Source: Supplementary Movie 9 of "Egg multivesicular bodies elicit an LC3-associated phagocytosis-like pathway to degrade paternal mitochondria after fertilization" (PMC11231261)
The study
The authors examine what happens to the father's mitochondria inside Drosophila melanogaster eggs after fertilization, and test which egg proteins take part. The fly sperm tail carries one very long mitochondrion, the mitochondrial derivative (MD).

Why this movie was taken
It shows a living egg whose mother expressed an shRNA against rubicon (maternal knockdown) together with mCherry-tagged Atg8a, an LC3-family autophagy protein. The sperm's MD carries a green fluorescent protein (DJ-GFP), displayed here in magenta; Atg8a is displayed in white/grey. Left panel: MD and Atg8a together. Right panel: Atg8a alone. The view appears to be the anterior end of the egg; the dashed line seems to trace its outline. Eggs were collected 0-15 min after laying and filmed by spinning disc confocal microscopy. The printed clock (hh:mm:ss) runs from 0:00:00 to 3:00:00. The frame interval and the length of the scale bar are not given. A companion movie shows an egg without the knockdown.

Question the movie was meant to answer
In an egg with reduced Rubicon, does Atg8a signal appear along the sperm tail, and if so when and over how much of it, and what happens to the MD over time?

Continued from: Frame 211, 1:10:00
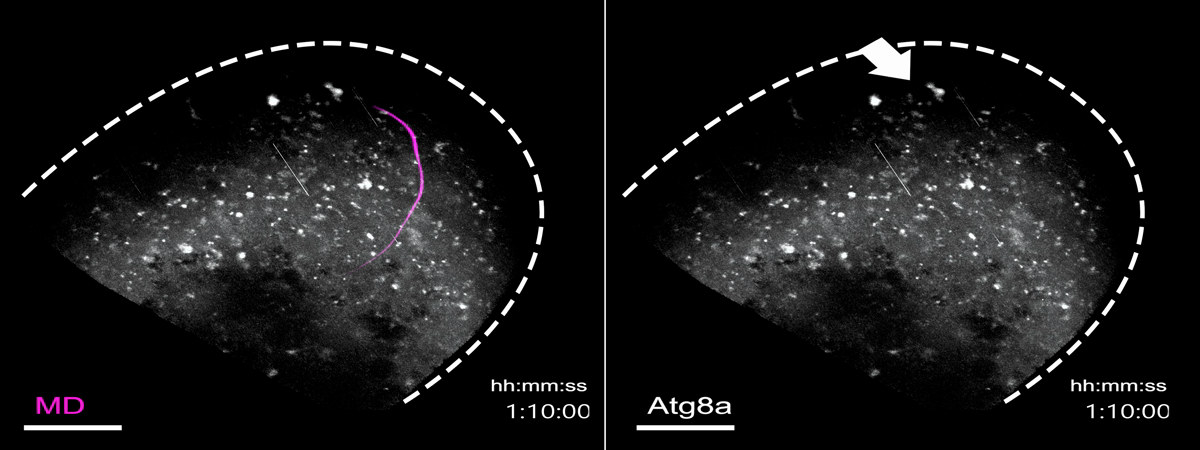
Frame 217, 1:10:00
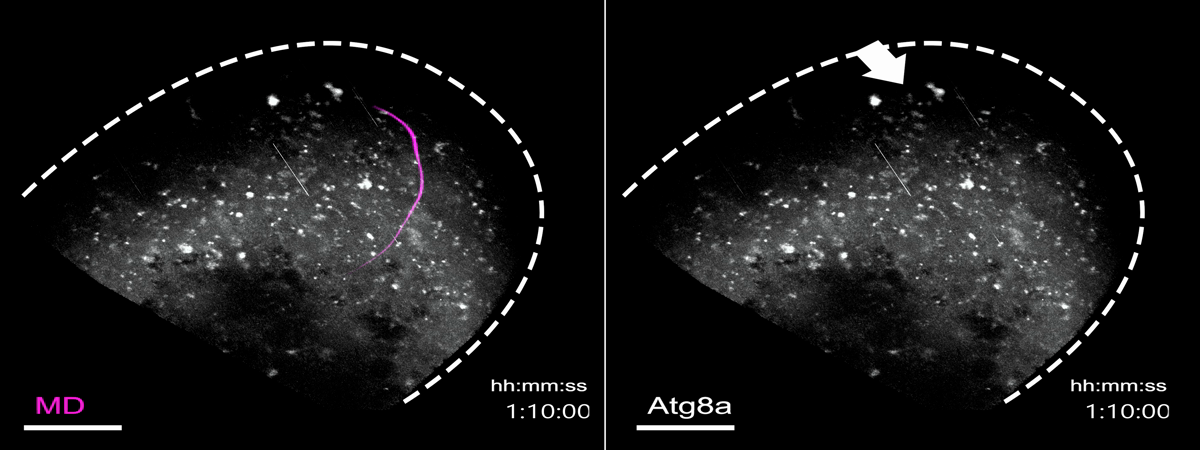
The egg does not change here: the clock stays at 1:10:00 while one image is held and only the authors' arrow moves, so the interval says nothing about how fast Atg8a disperses or the MD is lost.

The held image does show that the two remaining Atg8a clumps differ. One is compact and rounded, while the other, nearer the MD, has two lobes, as if two membrane bodies were touching or merging; a single image cannot show whether they are fusing or separating. Neither is drawn out along a line, so nothing in their shape now marks a tail segment, and no DJ-GFP is visible in either. Deeper in the egg, Atg8a puncta form a small ring around a dark core, probably membranes around yolk or lipid, which again shows that Rubicon-depleted cytoplasm gathers Atg8a away from the tail. The visible MD remains a smooth, uncoated arc.

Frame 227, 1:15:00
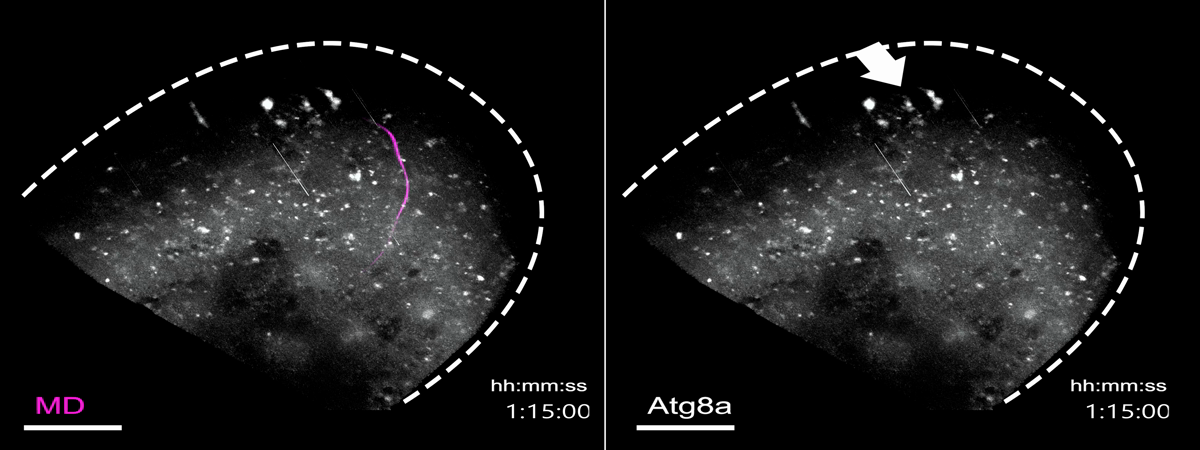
The egg's cytoplasm is moving again, and Atg8a-bearing membranes reappear under the surface. Several small bodies now lie between and just below the two bright clumps, and a short streak farther along the surface brightens, near where the beaded second site faded. Their return within five minutes makes focus shifts a likelier cause of the earlier losses than Atg8a release, although fresh clustering is possible. None carries visible DJ-GFP, so they still cannot be assigned to the tail.

The MD arc and a large Atg8a cluster beside it shift the same way, as shared flow would produce. The MD's upper end draws away from the surface clumps. Its deeper end thins and shows a faint gap, which could be local breakage but is more simply the tail dipping out of focus. A few puncta touch the MD, without forming a coat.

Soft Atg8a clouds also emerge in the deep cytoplasm, perhaps yolk-free islands around dividing nuclei, though nuclei are not labelled.

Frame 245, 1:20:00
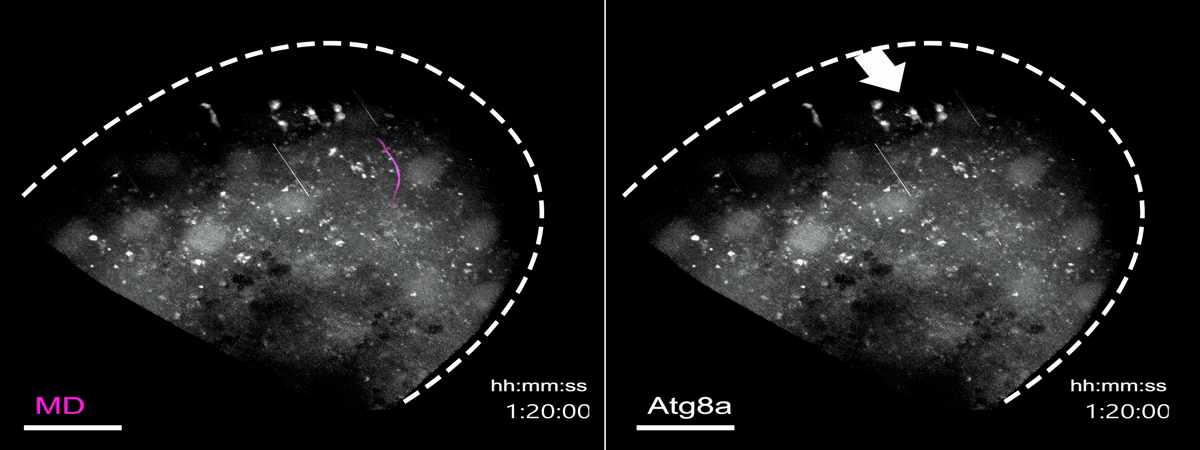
The egg's syncytial cytoplasm is organising itself into rounded domains. Within five minutes, soft, spaced Atg8a clouds appear through the deeper cytoplasm, with most bright puncta between or around them. This strengthens the idea of islands around dividing nuclei, which in early fly embryos spread outward at about this age; diffuse Atg8a probably fills the islands or the nuclei themselves, so the clouds need not be autophagic. The companion egg without the knockdown forms the same clouds, at 0:55, so they do not depend on Rubicon loss.

Beneath the surface, the large rounded Atg8a clump gives way to a smaller pair of bodies, and neighbouring ones look more knotted and faintly linked. The streak farther along brightens and bends, shifting the same way as the clumps. Membrane remodelling or rotation through focus would fit, and still no DJ-GFP is visible there.

The visible MD shrinks to roughly half its length, losing mainly its deep end, and what remains is thinner, with its peak DJ-GFP signal down by about a third. Flow out of the imaged volume probably explains most of this, because the whole cytoplasm has rearranged, but some loss of DJ-GFP cannot be excluded. The remaining arc is still smooth, without an Atg8a coat.

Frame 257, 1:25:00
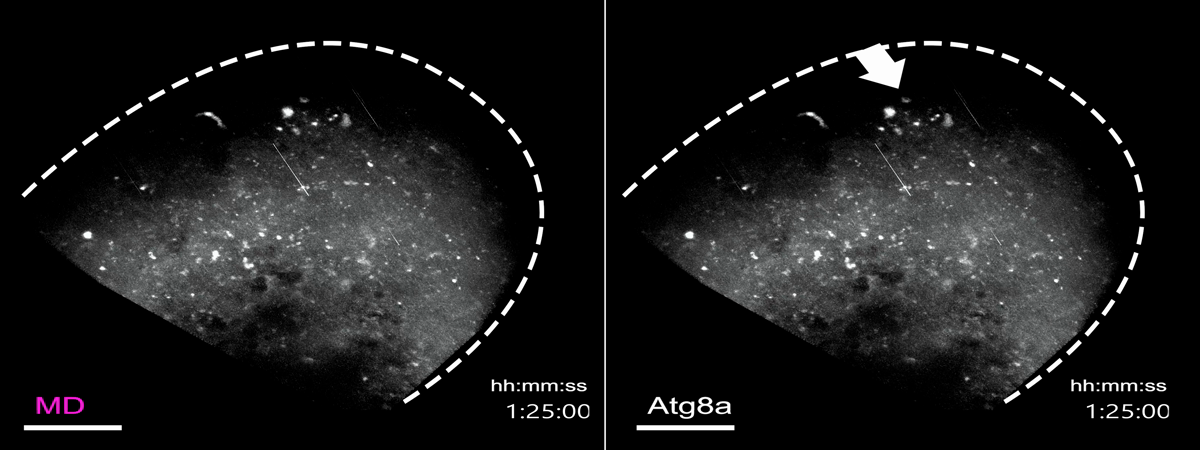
The egg's interior has been stirred strongly, and the last visible MD arc is gone: no DJ-GFP remains in view. The yolk-like dark bodies and puncta around the arc have rearranged too, so flow out of the imaged volume is a good explanation. Degradation is not excluded by the speed, because the arc was already shorter and dimmer, and in the companion egg without the knockdown nearly all visible DJ-GFP also disappears within five minutes, from 0:15 to 0:20, where an Atg8a line marks part of the tail. No such line replaces the arc here. Many deep puncta are now stretched and lined up along one direction, as if swept by a current, possibly while being imaged.

The soft Atg8a clouds vanish together, leaving a more even cytoplasm. If they were nuclei or nuclear islands, synchronous nuclear-envelope breakdown at mitosis could release Atg8a, but flow or a focal shift could also remove them.

Beneath the surface, the Atg8a bodies stay in the same region, so they are probably held in the cortical layer. One clump becomes compact and bright while others fragment, and the separate streak bends into a hook. Its filament-like shape could mark a tail segment, but without DJ-GFP this remains unproven.

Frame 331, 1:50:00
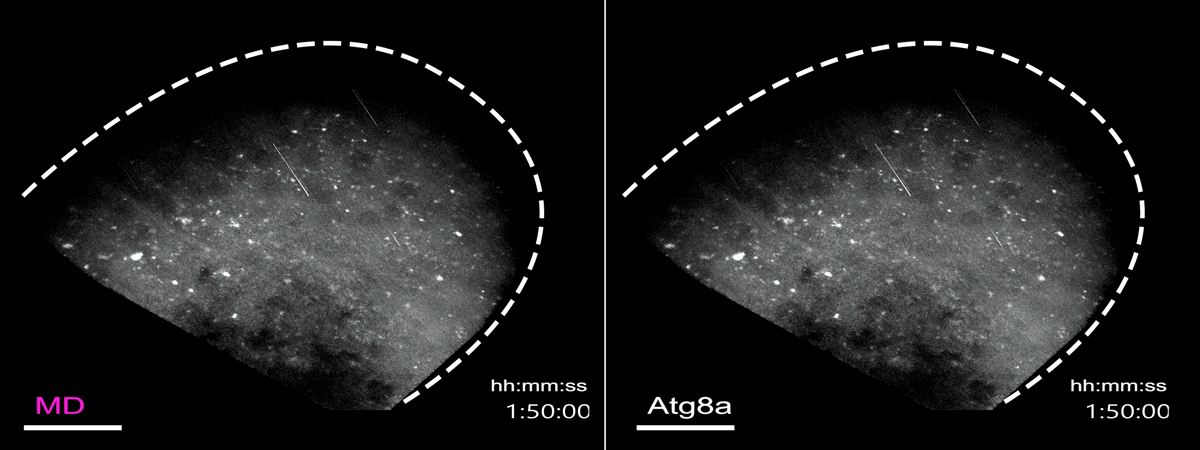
The syncytial egg is cycling: soft Atg8a clouds return together at 1:30 as about twenty evenly spaced, rounded domains, are gone at 1:35 and 1:40, return drawn out and blurred at 1:45, and have vanished again by 1:50, when dim rounded patches dot the outer cytoplasm instead. Repeated, synchronous return strengthens the nuclear reading, and returns 10 to 15 minutes apart fit early fly nuclear cycles of about ten minutes (PMC3616919). Which phase is bright is open. Diffuse Atg8a may fill interphase nuclei and escape at mitosis, or the clouds may be organelle-poor spindle regions and the dim patches interphase nuclei that exclude Atg8a. Five-minute sampling is too coarse to decide.

The Atg8a assembly under the surface ends abruptly. By 1:30 most clumps are gone and the hook has dimmed; by 1:35 only small puncta remain there. This weakens my idea that the cortex held it firmly. Disassembly, degradation or displacement by nuclei and flow would all fit.

No MD strand reappears at the sampled times; one isolated DJ-GFP speck at 1:30 is too small to tell from noise. The MD may lie elsewhere or have been lost. With no visible tail, Rubicon's effect on its breakdown cannot be judged here.

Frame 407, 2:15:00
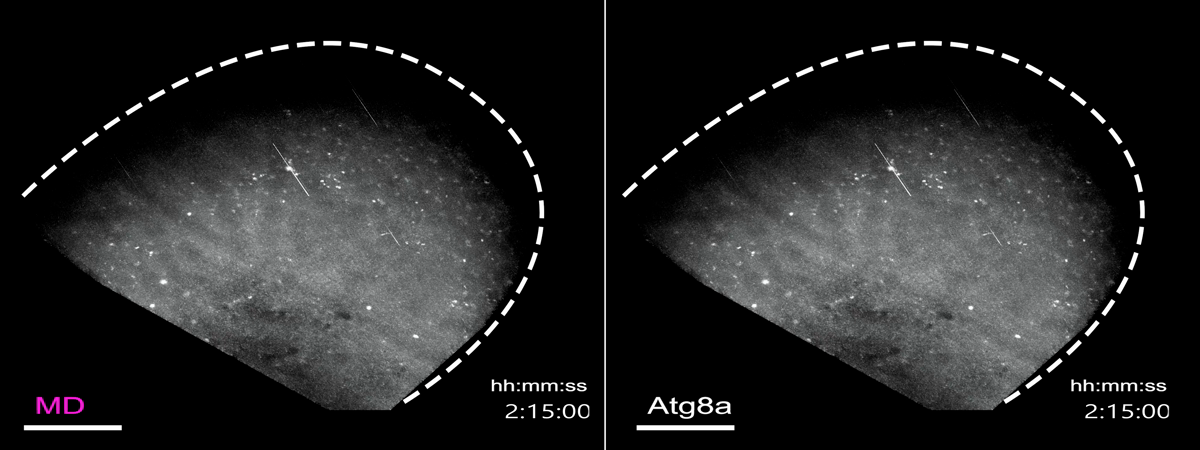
The embryo still shows no DJ-GFP at any sampled time, so this interval adds nothing on whether Rubicon-depleted cytoplasm coats or breaks down the MD. The tail may be elsewhere or already lost.

The Atg8a-bearing compartments instead reorganise with the developing syncytium. Many small, fairly evenly spaced Atg8a spots appear beneath the anterior surface at 1:55 and 2:00, largely disappear at 2:05 and 2:10, and return at 2:15. This spacing and recurrence suggest membranes organised around nuclei or their centrosomes, which reach the cortex at about this age in other fly embryos; a changing focal plane could contribute. At 1:55 dim rounded patches still lie among the spots, as nuclei that exclude Atg8a would. A few soft deep clouds appear only at 2:05, just as the spots vanish. They could be nuclei remaining in the interior, but are too few and irregular to strengthen the nuclear reading.

Large deep puncta become sparser and the dark, yolk-like region shrinks, leaving a more even cytoplasm. Compartment turnover or sorting by flow would fit. The small Atg8a clusters near the surface at 2:10 and 2:15 do not rebuild the earlier mesh.

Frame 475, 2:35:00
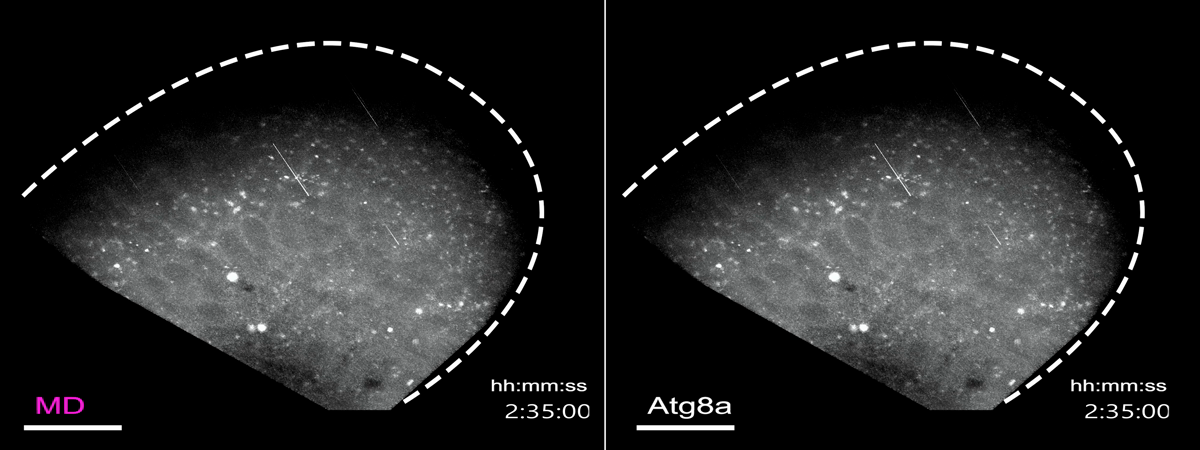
The embryo still shows no DJ-GFP, so the MD's fate remains open, but its Atg8a compartments keep changing. Three large, bright bodies appear in the deep cytoplasm at 2:25 and are larger or brighter at 2:30. By 2:35 one is big and round, and two others sit side by side. Fusing autophagic or endolysosomal compartments could produce these, although flow into the imaged volume is possible, and nothing links them to sperm remnants.

From 2:25, dim oval domains with faintly brighter borders also become clearer beneath the anterior surface, the reverse of the earlier bright clouds. They are probably organelle-rich territories that exclude Atg8a; if they are nuclei, they do not fit the idea that Atg8a fills interphase nuclei.

The small, spaced spots nearer the surface now persist at every sampled time. That weakens my case for their cycling with mitosis, unless the nuclear cycles are lengthening, as they do in later syncytial fly embryos.

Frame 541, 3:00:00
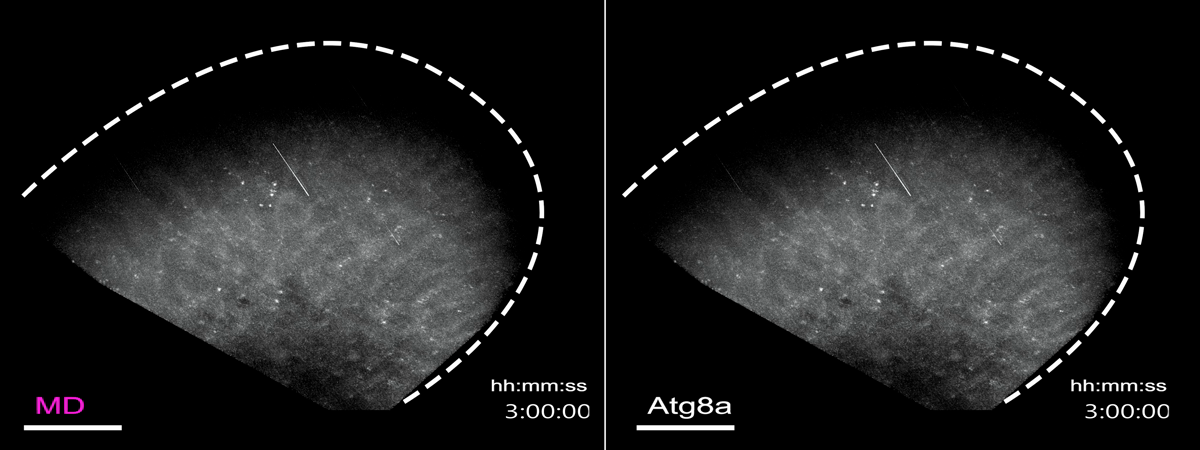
The embryo is thinning out its bright Atg8a compartments as its cytoplasm takes on a more layered order. Most of the small spots under the anterior surface fade between 2:40 and 2:45, so their earlier persistence was temporary. Several large deep bodies are present at 2:40; one remains bright at 2:50, at the edge of a spreading dark, probably yolk-rich interior, and by 3:00 it is gone. Degradation, sorting inward with yolk or a drift in focus could each contribute; diffuse Atg8a dims less.

The oval domains give way to faint bands running inward from the surface. At this age fly embryos usually cellularise, with nuclei and cytoplasm lengthening along that axis, but no membrane is labelled here.

No DJ-GFP returns, so the MD's fate stays unresolved. In this Rubicon-depleted egg, Atg8a gathered strongly but patchily near the tail from about 50 minutes, with no clear coat, and the MD was still smooth when last seen at 1:20.

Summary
A fly egg takes in the whole sperm tail, and egg-derived vesicles and autophagy proteins normally help destroy its mitochondrial derivative (MD). In this Rubicon-depleted egg, cytoplasmic flow moved and bent the MD through the first 45 minutes. Strands under the surface faded to about a fifth of their DJ-GFP signal between 0:25 and 0:45 while keeping much the same path; the thick stretch stayed bright, smooth and without a clear Atg8a coat. By 0:50, Atg8a formed a bright branching assembly where those strands had run, and it thickened by 0:55. It became knots by 1:05 and clumps by 1:10, with smaller bodies reappearing by 1:15, and had largely gone by 1:35. The thick MD stretch was last seen at 1:20, shorter and dimmer but still smooth; no MD strand was visible at the sampled times from 1:25. Soft Atg8a clouds appeared and disappeared between about 1:15 and 1:50, probably with the nuclear cycles. Many bright Atg8a compartments thinned out over three hours, and faint inward bands at 3:00 may reflect early cellularisation.

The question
Atg8a gathers strongly near the tail only from 0:50, after at most a faint hint at 0:45, and remains patchy at one main site with a small second one. At 1:00 one thin bar of the assembly follows the path of the faded strand toward the MD tip, so part of it probably sits on a short tail segment, though DJ-GFP is not visible within most of it and contact is unproven. The bright MD is uncoated at 0:50, 1:05 and 1:20.

In the companion egg without the knockdown, fine Atg8a lines lie on the tail by 0:20, almost no DJ-GFP is left in view by 0:25, and the lines outlast it. Soft clouds appear there at 0:55, against about 1:15 to 1:20 here, so the eggs may differ in age. Even by that developmental marker the MD lasts longer here: it is still visible when the clouds form, whereas in the companion it is gone about half an hour before. This fits late, limited Atg8a recruitment and slower MD loss when Rubicon is reduced, but one egg of each kind cannot prove the cause. No clear fragmentation is seen, and degradation and displacement cannot be separated at 1:25.

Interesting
First, Atg8a gathered where DJ-GFP had faded, while the neighbouring bright MD stayed bare. Since Atg8a lines outlast DJ-GFP in the companion egg, Atg8a here may mark a sheath left after local MD damage; vesicles beside the tail remain possible. I have moderate confidence. Faster, deeper imaging with an axoneme marker and a second MD label, followed by electron microscopy of the same site, could distinguish these.

Second, soft Atg8a clouds came and went together between 1:15 and 1:50, with dim patches at 1:50, and the companion egg has similar clouds. Atg8a, which has a known nuclear role in flies (PMC7262597), or free mCherry cleaved from it, may enter nuclei and escape at mitosis; alternatively the clouds are organelle-poor spindle regions. I am moderately sure of a link to nuclear cycles and unsure of the phase. A histone marker, with mCherry alone and lipidation-defective Atg8a as controls, would test this.

Third, large deep Atg8a bodies appeared at 2:25 and were gone by 3:00. They may be fusing endolysosomes digesting yolk or other cargo, though focus drift is possible. My confidence is low; lysosome and yolk markers in whole-depth stacks, with and without Rubicon, would help.

